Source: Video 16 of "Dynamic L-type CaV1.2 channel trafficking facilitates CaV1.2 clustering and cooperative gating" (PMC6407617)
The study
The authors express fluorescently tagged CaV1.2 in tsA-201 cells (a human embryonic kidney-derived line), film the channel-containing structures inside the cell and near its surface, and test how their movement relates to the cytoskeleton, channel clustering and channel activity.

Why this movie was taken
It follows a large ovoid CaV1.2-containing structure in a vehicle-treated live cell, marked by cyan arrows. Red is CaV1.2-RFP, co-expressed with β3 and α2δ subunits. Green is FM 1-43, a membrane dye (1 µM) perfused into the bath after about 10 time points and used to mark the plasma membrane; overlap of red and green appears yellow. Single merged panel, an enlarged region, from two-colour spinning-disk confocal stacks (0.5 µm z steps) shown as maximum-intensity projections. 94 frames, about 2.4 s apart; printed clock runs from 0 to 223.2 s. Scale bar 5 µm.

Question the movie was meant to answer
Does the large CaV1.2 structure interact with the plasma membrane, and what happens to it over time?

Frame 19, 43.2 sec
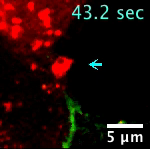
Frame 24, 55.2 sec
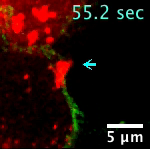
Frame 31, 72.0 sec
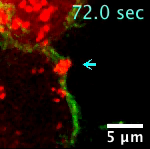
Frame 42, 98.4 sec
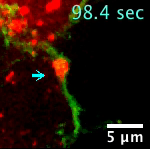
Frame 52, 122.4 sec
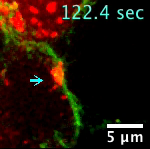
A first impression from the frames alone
Rapid, nearly whole-body dye loading, at about the time the body points outward. Frames show the body mainly channel-coloured at 74.4 s and broadly dye-positive by 81.6 s, and it stays so to 98.4 s. At 81.6 s its tip also reaches outward by roughly half a micrometre compared with 72-74 s. Slow delivery by separate endocytic vesicles would more readily give a gradual, patchy rise. Inference: a brief opening to the bath (kiss-and-run-like or an invaginated compartment) could load much of the membrane at once. The caution is that new dye patches appear near the junction and at the lower margin in the same frame, so a focus or z-range change may contribute.

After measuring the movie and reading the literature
Dye jump in body is real but unproven opening
In one cell, a large calcium-channel body gains membrane dye faster than its surroundings for a few seconds and largely keeps it, but it was already half loaded, the gain began on one side, and the movie cannot tell dye inside the body from stained membrane lying over it.

This is one event in one body. The decisive test, dye signal in each z slice, cannot be run, because the movie is a median-filtered maximum projection. Opening of the body to the bath is therefore untested.

What is seen is a real, mostly lasting gain of dye. Green signal in the body rises from 41 to 71 units between frames 33 and 35, the largest step in its trace, and averages 1.75 times its earlier level afterwards, against 0.99-1.32 in five reference regions. Over pixels that are red throughout frames 31-37, the level goes from 37 to 66 to 69, and it outpaces the adjoining stained membrane. That speaks against gain change or a merely passing artefact, and against my own first reading.

Yet the event is less sharp than described. The body has been gaining dye since about 45 s and is half loaded by 74.4 s. At frames 34-36 the gain is 62 units on the upper-inner side, beside the junction, but 9 on the lower-inner side, evening out only by frames 39-42. The signal dips to 52 at frame 38. Smooth uptake fits nearly as well as a step (p = 0.09, power about 68%). The tip moves 0.3-0.4 µm, within its usual range. Dye patches appear elsewhere in the same frames: those inside the cell vanish, those at lower left stay.

Other movies do not settle it. In Video 7 one large body goes from 4 to 169 units in 15 s as it reaches the margin. In Video 2, 5 of 13 seeded bodies could be followed; their largest step is 11-27% of the total in four and 47% in one, and the present body, at about 31%, falls within this range. In Video 17, where the authors report no uptake, red puncta beside stained membrane have median green 80-90, against 32-46 elsewhere. Overlap alone can thus look like loading.

The best account is gradual staining of a body lying on the membrane, with an uneven fast phase and an unknown share of overlapping membrane. A brief opening or widening neck keeps about 12-15%. Later, dye-positive fragments leave the margin, so some dye does end up inside.

The source paper already reports rapid uptake by this structure and proposes kiss-and-linger and fusion pores. Figs. 2, 5 and 6 were opened; Fig. S7, which shows this experiment, could be read only by legend. Reopening pores are known for receptor vesicles in neurons. What remains new is only the timing and uneven start of one fast phase.

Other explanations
1. Brief opening, or widening of a neck, near 77-82 s: about 15%. For: largest step, not shared by references, persistent, outpaces adjacent membrane; abrupt loading is visible in Video 7 (1 body), though that gain also coincides with moving onto a bright margin. Against: half loaded already, uneven, not significant as a step, dips at frame 38. The uneven start next to the junction could also be a neck there, so it does not exclude opening.
2. Continuously surface-connected invagination, limited by dye access: about 17%. For: rise from 45 s, core equals rim. Against: lags the lower margin; gain over adjacent membrane is not constant.
3. Many small dye vesicles arriving: about 5%. No green-only arrivals seen in the frames viewed.
4. Gain, drift, repeated frames or codec: about 3%. Margin x0.99, background constant, shifts up to 0.5 px.

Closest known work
Nearest: PMC6407617 (source, opened): the same body, dye and claim of rapid uptake and surface communication. Left as new: only the timing, size and uneven start of the fast phase, in one event, plus an unproven coincidence with a tip movement.
PMC4217495 (opened, passages): receptor vesicles in neurons that stay at the surface and reopen a fusion pore; same idea, different cell, cargo and pH-sensitive readout.
PMC3358275 (opened, passages): FM1-43 time lapse of bulk endosome formation in nerve terminals; same dye and large compartments, opposite starting state.
PMC6135870 (opened, passages): CaV1.2 internalisation with a 7.5 min time constant and Rab11a recycling; same channel, no dye loading.
PMC5611439, PMC5013665, PMC8197997: abstracts only, not opened.

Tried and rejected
Global gain, drift and repeated frames: rejected. Secure single step: not favoured, but 68% power leaves a modest step open. Uniform whole-body jump: not seen, gain is uneven. My first reading that the rise is mainly a passing projection excursion: weakened by a check, since most of it persists and outpaces adjacent membrane. My first Video 17 figure (median 57-92) mixed margin, interior and yellow debris; replaced by the split in a check. First Video 7 tracking lost the body; hand-seeded positions used. Only 5 of 13 Video 2 bodies could be followed, and track swaps were not checked by eye. Tests that could not be run: per-slice intensity, raw unsaturated data, pH-sensitive tag, fluid dye, quencher, fusion or scission inhibitors.

